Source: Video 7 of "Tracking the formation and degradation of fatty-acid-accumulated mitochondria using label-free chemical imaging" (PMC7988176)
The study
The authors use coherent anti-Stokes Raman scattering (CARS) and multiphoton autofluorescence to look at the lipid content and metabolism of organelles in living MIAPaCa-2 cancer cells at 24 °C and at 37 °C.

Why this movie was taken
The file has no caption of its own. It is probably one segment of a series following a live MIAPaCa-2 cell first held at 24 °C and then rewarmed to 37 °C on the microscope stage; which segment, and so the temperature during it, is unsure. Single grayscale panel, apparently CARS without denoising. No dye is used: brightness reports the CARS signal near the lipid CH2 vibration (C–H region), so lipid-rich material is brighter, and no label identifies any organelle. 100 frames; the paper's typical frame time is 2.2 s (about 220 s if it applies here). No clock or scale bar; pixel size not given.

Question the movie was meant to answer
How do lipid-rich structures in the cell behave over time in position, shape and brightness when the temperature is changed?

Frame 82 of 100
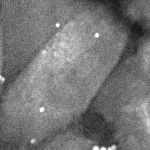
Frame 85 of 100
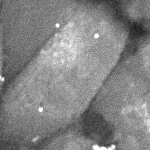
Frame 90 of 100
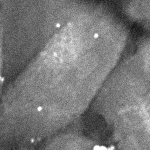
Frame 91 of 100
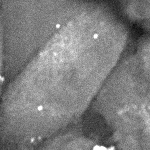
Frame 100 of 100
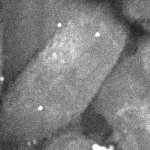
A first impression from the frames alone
One lipid-rich body resolves into two, which nearly rejoin and then travel outward together. Seen in frames: the body stretches at frame 85, shows two spots with a clear gap at 88, narrows that gap at 90, and the pair shifts outward together by 97-100 without merging. Both spots lie along the cell border, the same line the body followed outward earlier. Inference: two adherent droplets linked by a tether or sharing a cortical track are likely. Fission is possible, and so is an organelle other than a lipid droplet. The coupled travel after separation is the unusual part, because other contacting droplets here part and move independently.

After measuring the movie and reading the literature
Touching fat-rich dots part and drift back
One bright fat-rich dot near a cancer cell's edge comes apart once into two dots that then move closer again over half a minute, most likely neighbouring droplets that had been touching, though division of a single body is not ruled out.

What counts against my favoured reading comes first. If the body had been two droplets all along, a gap might have shown before the split. By a model-free line profile it did not, in 0 of 86 frames; two-Gaussian fits had suggested two lobes in frames 36-41, and I withdraw that as proof. Rejoining is also not shown: the movie ends with the spots still apart. There is one body, one clean split and one cell.

The split itself is real. The body stretches in frames 85-86 and is two spots from frame 87 to the end. A clear valley lies between them in 14 of 14 frames, against 0 of 500 control-dot frames. The spots begin 9-9.6 px apart, about 2 um on my reading of the scale bar, and are 4.5-6 px apart in frames 96-100. The cell itself moves 0.15 px or less.

The coupled travel does not hold as written. Both spots end further out, but the inner one moves further and catches up, and part of the shift undoes an inward jump just before the split. Their steps are uncorrelated (r=0.11, 13 steps, p=0.36). A synthetic rigid pair gives r=0.98, so a stiff bond is excluded and a loose one is not.

I still favour neighbouring droplets that touch and part, at about 60%. The body is elongated with a turning axis, its signal over background rises by about 40% at the split while two other dots change by -5% and +8%, and a compact spot sits at the same place at the start of Video 8. Another pair at the left edge goes from about 6 px apart to 3-4, then to 10, then to 3. None of these is decisive. A single rod-like body that divides, at about 20%, fits the elongation as well, and changing focus can alter the signal. Cause, contact and identity are untested: one depth, no label.

The source paper already says droplet aggregates usually undergo rapid contact and dissociation, and droplets separating into smaller puncta are reported in HeLa cells. All panels of Figure 4 were viewed; panel D shows this body without an arrow, and no panel shows the split. Videos 8 and 9 are identical files. The finding is an ordinary kind of event, and its unusual part, coupled travel, is unsupported.

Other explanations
1. One elongated droplet or organelle divides at frames 85-87; about 20%. For: a continuous stretch leads to the split, and no gap is resolved in any of 86 earlier frames. Against: summed signal rises instead of staying level and one compact spot follows in Video 8; CARS signal is not proportional to volume, so this is a weak test.
2. Two bodies held by a stretchable link; about 10%. For: the gap narrows and both end further out. Against: steps uncorrelated, which excludes only a stiff link. Not needed.
3. A second body comes into focus beside the first; about 10%. For: the signal rise. Against: continuous stretch in frames 85-86.
4. Scan, drift or display artefact: <1%.
Identity (droplet, altered mitochondrion, autophagic body) cannot be decided in this movie.

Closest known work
Nearest: PMC7988176 (source, opened) states rapid contact and dissociation of droplets in these cells; this pair is not described. PMC10582609 (passages opened): in live HeLa cells droplet puncta separate into two or smaller puncta, and smaller ones contact and fuse; same visible event, dye-labelled, and called fission and fusion there. PMC3692517 (passages opened): droplet clusters break up into smaller clusters and single droplets; hormone-driven. PMC9527339 (passages opened): review of motor-driven droplet motion. PMC4446796 (abstract only): bidirectional droplet motion on microtubules. What is left as new: only the coupled travel, which is unsupported here. Searches in checks found no paper on it but cover titles and abstracts only.

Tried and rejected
Earlier resolved separation in frames 36-41: suggested by model fits, not confirmed by line profile, withdrawn. Coupled travel: rigid form rejected with a synthetic positive control. Stage drift: rejected. Signal conservation as a test of division: inconclusive. Two-Gaussian preference as proof of two bodies: not specific; the fit also gave three false positives on the 'nuc' dot. Video 9 as an independent repeat: rejected, identical to Video 8. In the left-edge distance series, values near 15-24 px are a second unrelated edge object and were not used.

